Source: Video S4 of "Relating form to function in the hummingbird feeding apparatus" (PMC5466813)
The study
The author describes the hummingbird bill and tongue with microCT, histology and electron microscopy, and runs experiments on tongues of dead birds. The tongue is forked at its end into two grooves with thin, fringed walls, each supported by a cornified rod; this part contains no muscle.

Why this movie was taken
It is part of the post-mortem experiments on how the tongue interacts with nectar. A deceased, untreated Ruby-throated Hummingbird (Archilochus colubris) is filmed from above through a dissecting microscope, showing bill tip, tongue and a nectar reservoir (artificial nectar in these experiments is 18.6% sucrose). The tongue is moved between air, where it is out of focus, and nectar, where it is in focus. Single view, no stain or fluorescent marker. Real-time playback; no clock or scale bar. The bright oval is not identified.

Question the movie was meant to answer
What, if anything, does the tongue tip of a dead bird do as it passes into and out of nectar?

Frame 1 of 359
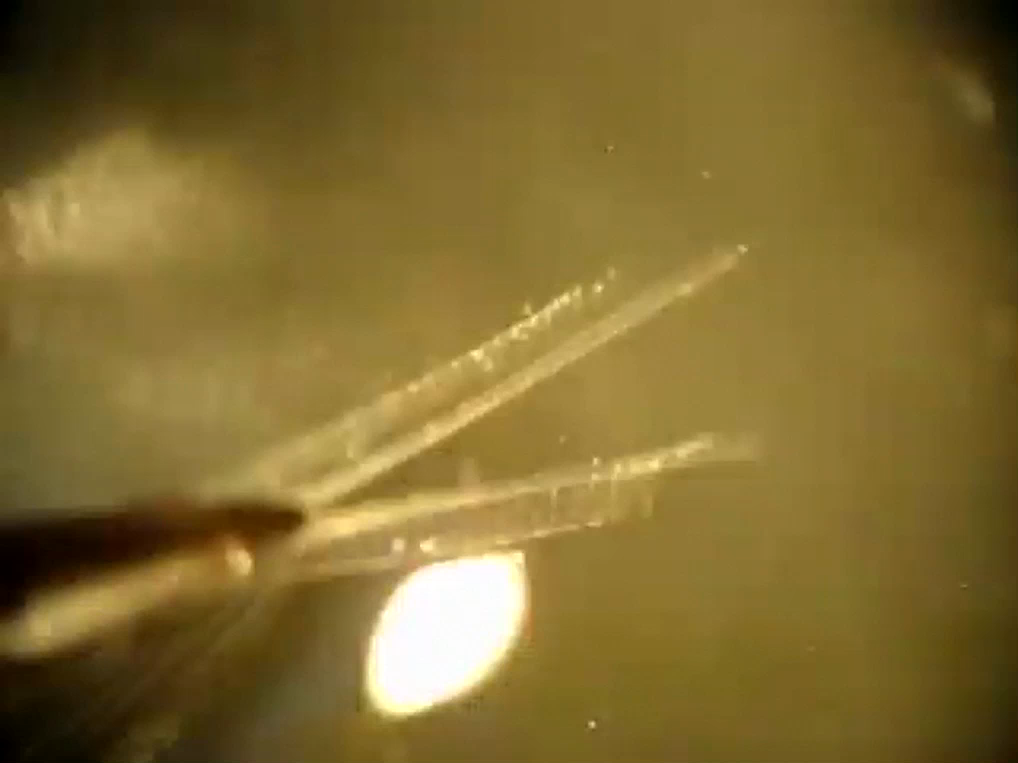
The forked tip of a Ruby-throated Hummingbird's tongue lies spread open beyond the bill, almost certainly immersed in nectar, since it is in sharp focus here and the set-up puts the tongue out of focus in air. Each branch is a groove whose thin, fringed wall is carried by a stiff cornified rod. The two branches diverge just past the dark bill tip. In each, a smooth, continuous strand that is probably the rod runs to the tip, while a ragged edge stands away from it with a translucent sheet between, so the walls look unfurled rather than rolled into a tube.

In live hummingbirds, other work shows the tips separating and their walls unfurling in nectar, then rolling closed around liquid as the tongue is withdrawn. Muscles at the tongue base and hyoid move the whole tongue in and out, but none lies in the tip. A dead bird removes nerve and muscle activity altogether, so any shape change here must come from surface tension, the elasticity of the keratinous walls and rods, or fluid drag and handling. The test is whether this open shape collapses in air and returns in nectar. One frame shows only the open state, not how it was reached.

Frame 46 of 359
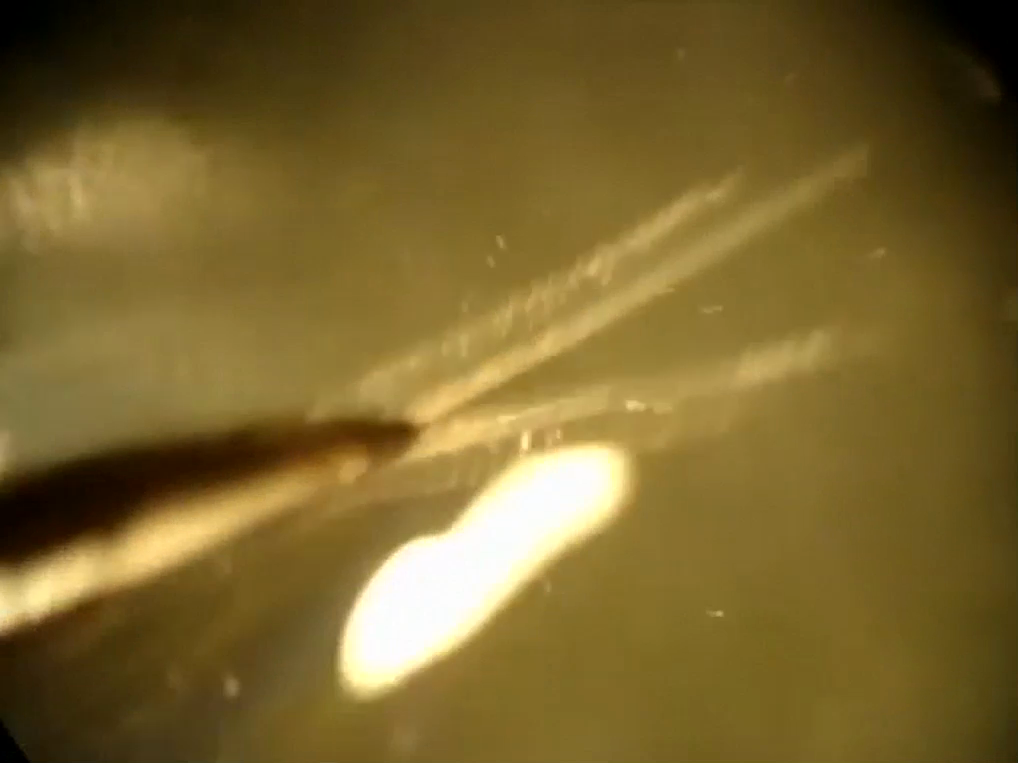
The dead tongue passes the test set in the first note: its tip collapses in air and reopens in nectar, twice over this interval, with no muscle or nerve activity to drive it. Each time the tip is lifted out, the two branches come together into a single tapering, glossy bundle just past the bill. Each time it goes back under, they are again separate, with the fringed edges standing away from their rods, nearly as at the start. The tip is still bundled as it comes into focus on one descent, so opening probably follows renewed contact with the bulk liquid rather than the lowering itself.

Probably the surface tension of the nectar film squeezes the flexible grooves together in air. Immersion removes that liquid–air boundary around them, letting the bent keratin spring back. Drag may contribute, but the repeatable match with air and nectar favours capillary force and elasticity. Whether each wall rolls into a tube, or how much nectar is trapped, cannot be resolved.

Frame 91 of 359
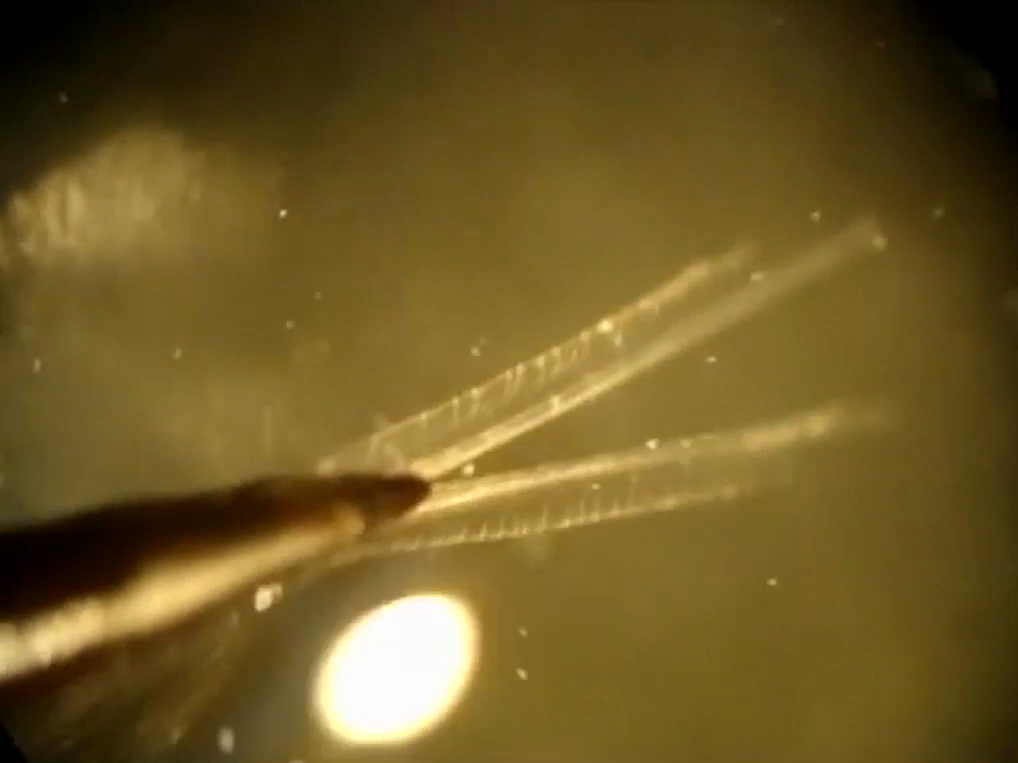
The dead tongue completes two more cycles, closing in air and reopening in nectar, so the tip behaves as a passive, reversible structure that shows no sign of wearing out. On each lift its branches merge into one glossy wedge, broadest just past the bill and narrowing to a lumpy point. The smooth gloss suggests a nectar film spanning the grooves, and the lumps are probably droplets or clumped fringes.

Both wedges are still fully closed as they come into focus on the way down, and in the very next frame both branches are fully spread. No half-open state is caught. This snap-like opening again fits release of surface tension at immersion, with the keratin springing back.

The reopened tip now shows its wall architecture best: the two rods face each other along the inside of the fork, and each thin wall extends outward, its edge cut into fine, separate slats. These flexible slats probably bend easily under a film, while the stiffer rods keep each branch straight and help restore its position.

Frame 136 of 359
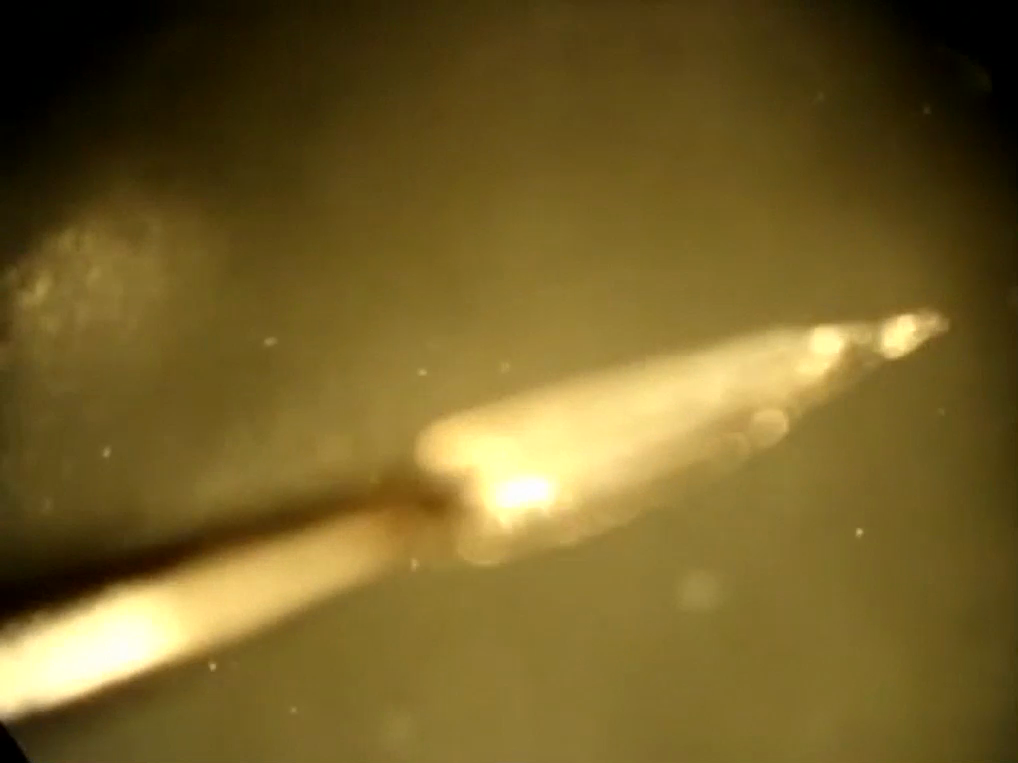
The dead tongue closes, reopens and closes again, and the first closing is slow enough to show its direction: it runs from the bill toward the tips, like a zip following the liquid. As the bill rises and the nectar surface draws down to the bill tip, both branches stay spread. One step later the part just beyond the bill is already bundled and glossy, while the outer ends, still under nectar, remain apart. By the next step the whole tip is out and is one wedge.

This matches other work on hummingbird tongues, where each fringe closes as it passes the air–nectar interface (PMC7671138). The likely force is therefore surface tension acting wherever the surface crosses the tongue, gathering rods and walls until their stiffness balances it. The exposed tongue keeps about the same length, so the bill is not closing it by sliding over the branches.

Reopening and the second closing each take a single frame step, too quick to show any order. The beads near the point return in nearly the same places on both lifts, so fringe structure probably sets where liquid collects. The nectar volume held cannot be measured.

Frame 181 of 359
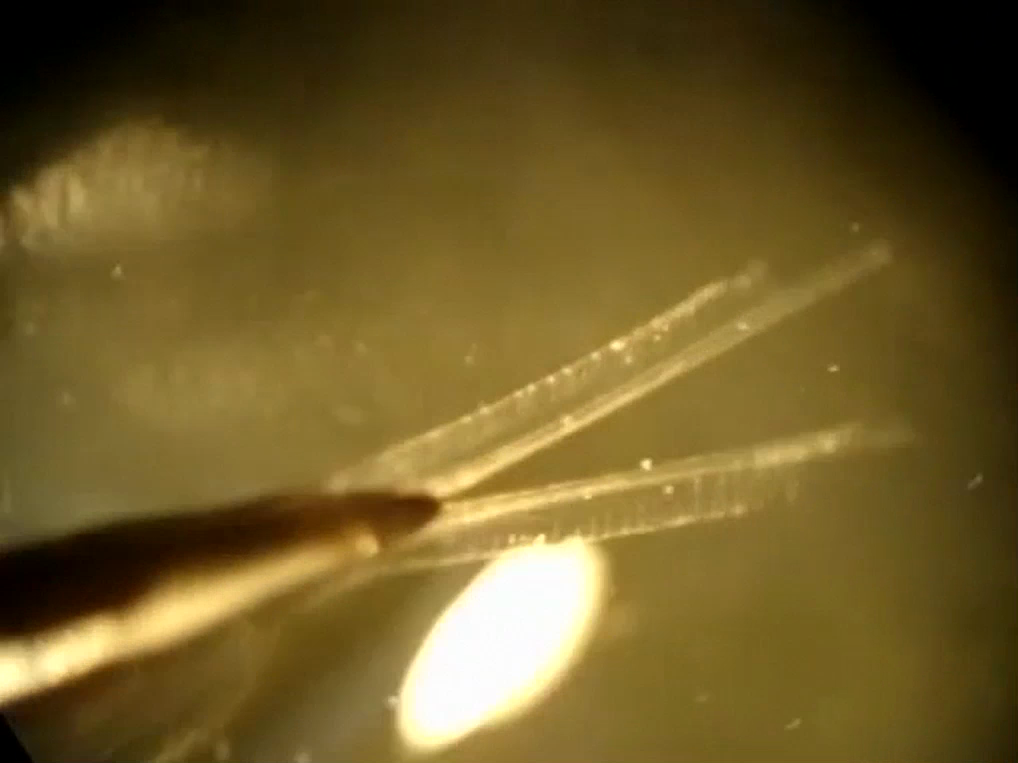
The dead tongue opens, closes and reopens, and its closing again travels from the bill to the tips as the nectar surface moves along it. After the first opening the bill tip stays close to the surface, which bends steeply around it, yet both branches remain apart for about fourteen frames with their outer slats standing free. Shallow immersion is therefore enough to hold the tip open as long as the branches themselves stay under.

When the surface slides past the bill tip, the near part of the tongue gathers into a bundle while the outer ends, still submerged, lie apart. In the next frame the bundle reaches almost to the point, which still seems to draw up a little nectar, and then the tip hangs free as a closed wedge. Surface tension at the passing liquid–air boundary is the probable cause.

The wedge barely changes over the next several frames, as expected if film tension is balanced by keratin stiffness. It then springs open in one frame step along its whole visible length as it goes under again. The large beads near the tip probably hold nectar carried out on the fringes.

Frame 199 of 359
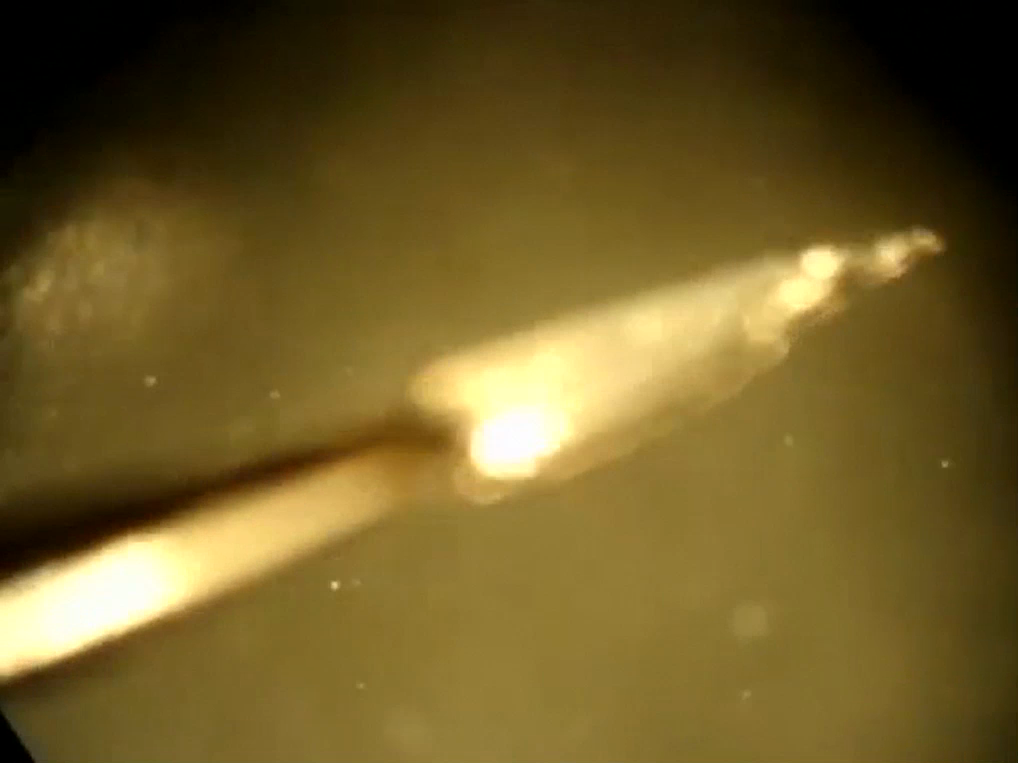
The dead tongue rests open while submerged, then closes completely between two consecutive frames as it is lifted out, so this passive closure is as abrupt as the openings. Its branches and flared walls hold steady through about nine frames of near-stillness in nectar, so flow is not needed to keep them open; this is probably the keratin's relaxed shape.

As the bill rises and the surface bends around it, the walls near the bill become hard to see through the curved liquid, but where their edges can still be followed they stand as far off their rods as before. The tongue therefore stays fully open until the surface reaches it. In the next frame it is in air and both branches are one beaded wedge, which then barely changes, again a resting balance of film tension and stiffness.

This lift is too quick to show whether the near part closed first. Such fast, muscle-free closing could trap nectar during a live bird's rapid licks, about fifteen a second in one hummingbird species (PMC7671138), though trapped volume is not measurable here.

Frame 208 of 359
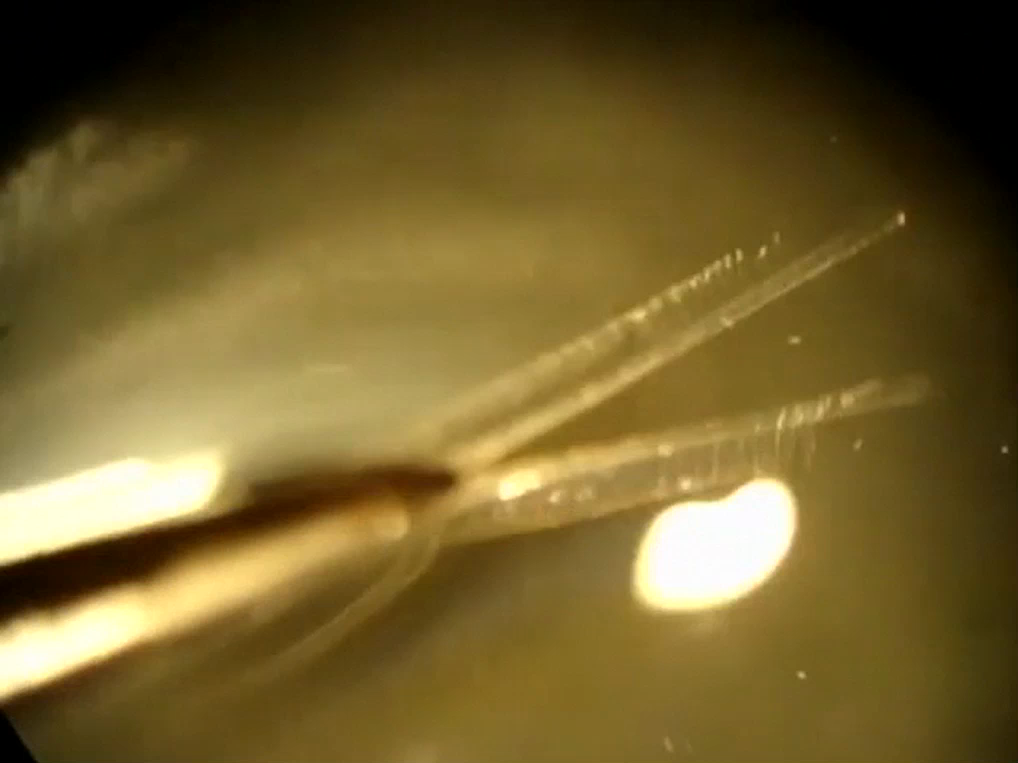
The dead tongue springs open between two consecutive frames. While it hangs in air its closed wedge holds steady, with the beads near the point in the same places, so film tension and keratin stiffness remain in balance.

Just before opening, bright streaks appear beside the point and along one flank of the still-bundled tip, probably light caught by the nectar surface as it bends up to meet the tongue; the same streaks were seen on an earlier lift, when the point was the last part to leave the liquid. In the next frame the branches are fully apart along their visible length, with the fringed edges off their rods and fine slats standing free on the outer part of one branch. The surface still curves around the bill tip.

So closure persists until about the moment of contact, and release needs no muscle: merging with bulk nectar probably removes the film's tension and lets the bent keratin recoil. The step is too quick to show whether any part of the tongue opened first.

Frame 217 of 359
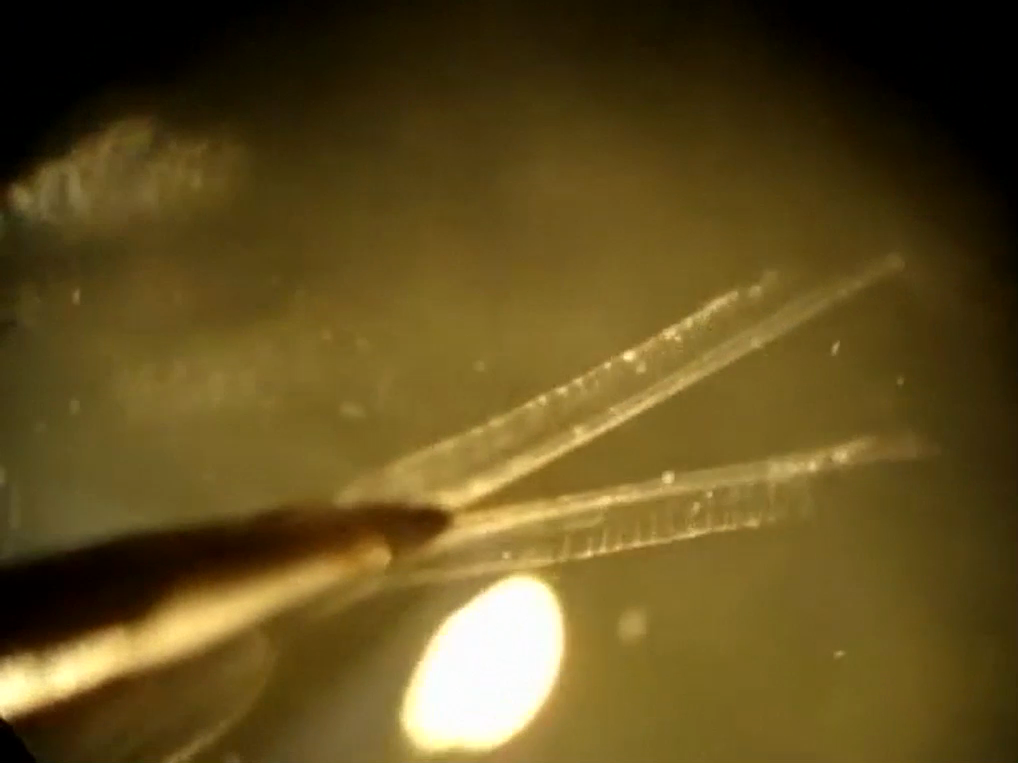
The dead tongue has already finished opening and simply stays open, so the recoil was complete within the single frame step in which the branches sprang apart. As the bill sinks a little farther, the angle between the rods and the distance of each wall from its rod stay nearly the same, near the bill as well as toward the tips. The walls therefore do not unroll gradually along their length; this is probably the relaxed shape of the keratin once no liquid–air boundary crosses it.

What changes is the nectar surface. Its steep curve retreats back along the bill and flattens, so the wall edges beside the bill tip, at first blurred by the curved liquid, come into clear view and can be followed back beside the bill.

Glints along one branch come and go as the bright oval shifts while the wall beneath keeps its position, so they are probably reflections rather than a film letting go.

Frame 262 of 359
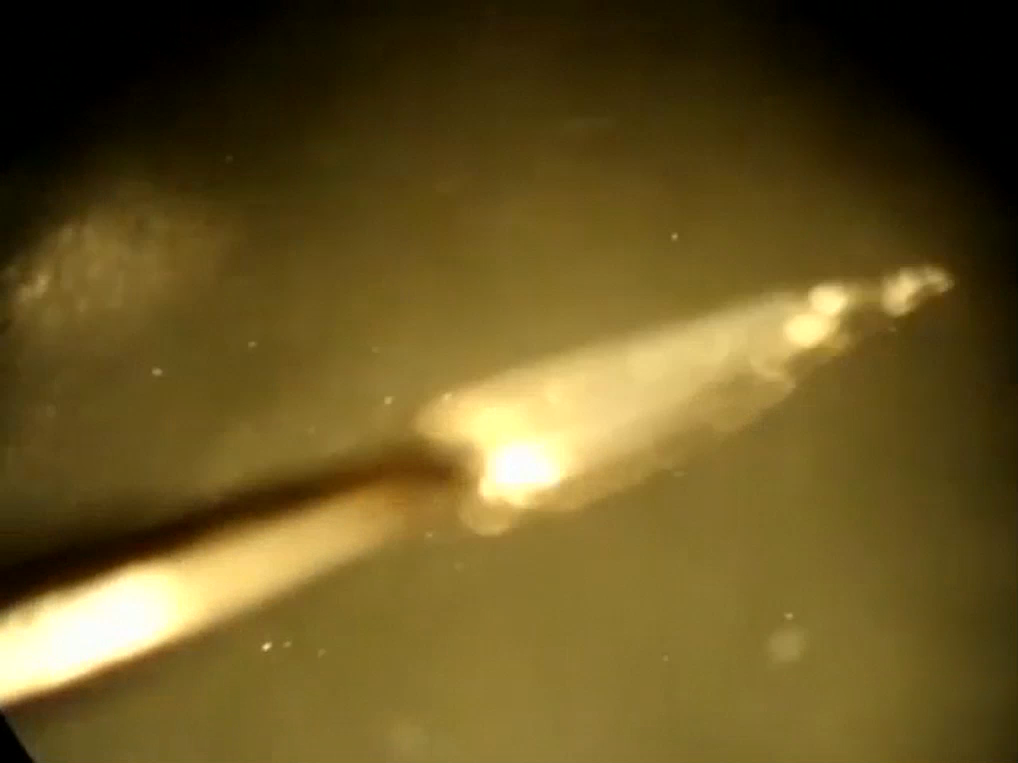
The dead tongue closes, reopens and closes again, and both closings progress from the bill toward the tips, keeping step with the nectar surface. Each time, the branches stay spread until the surface, drawn up around the rising bill, reaches the bill tip. Then the near part bundles into a glossy stem while the outer ends, still under nectar, remain apart, and within about another three frames the whole tip is a wedge in air.

Between these lifts the tongue opens in one frame step and is then held shallow. The bill rises until the surface curve sits at its tip, pauses, and sinks again, and the branches stay open throughout with their walls no narrower. So rising alone does not close the tongue; closing waits for the liquid–air boundary to cross the branches themselves.

This supports an elastic structure gathered locally by surface tension. Drag should act on the whole moving tongue rather than at the surface line, although a smaller contribution cannot be excluded. The latest wedge repeats the earlier form, so the resting balance in air is reproducible.

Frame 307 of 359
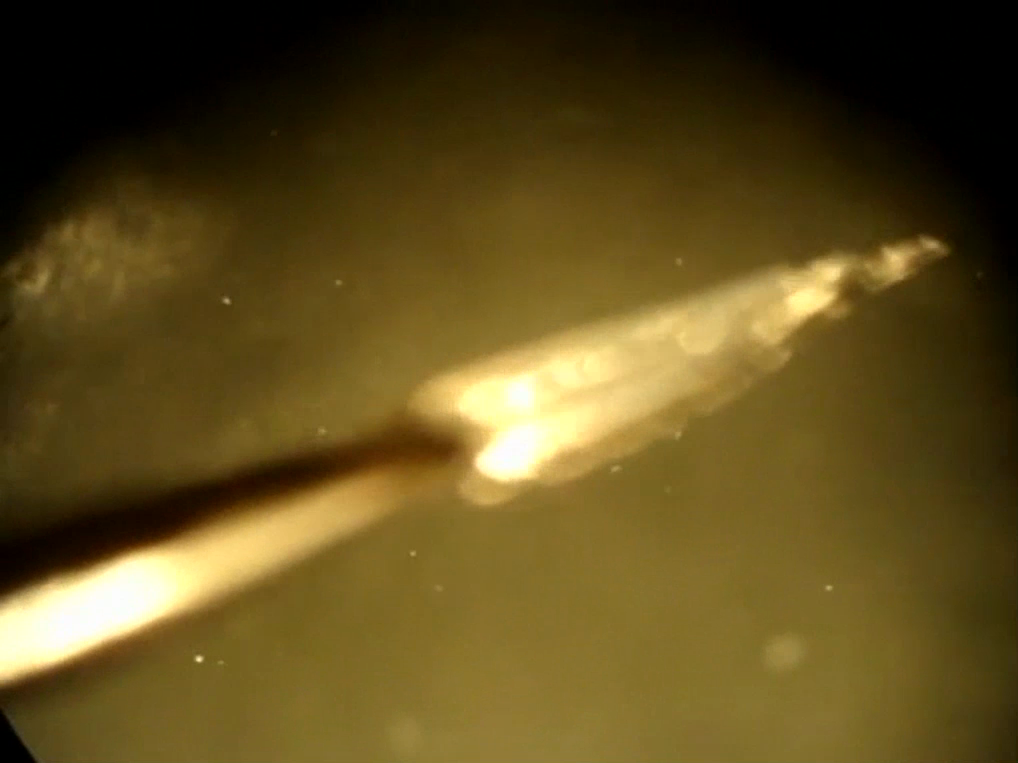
The dead tongue completes another cycle, and its closing is briefly run backward, which shows that the join between the branches tracks the nectar surface in both directions. In nectar both branches hold their spread. As the bill lifts clear, the near part of the tongue bundles first, roughly half of the visible tip, while the outer ends stay apart under the surface. The tongue then sinks slightly and the bundle shortens to about a quarter, the freed stretch spreading again; it lengthens once more, and the whole tip leaves as one wedge.

Surface tension at the liquid–air boundary probably gathers each stretch as it emerges, and elastic keratin reopens it as soon as it is covered. A response that reverses this readily needs no latch and no muscle.

The wedge now shows two lengthwise ridges with a darker seam between them, each with its own glossy base. The branches therefore probably lie side by side as two grooves under a shared film rather than merging into one tube, though whether each is sealed cannot be seen. Its beads look finer as it sharpens in air, so their apparent size depends on focus.

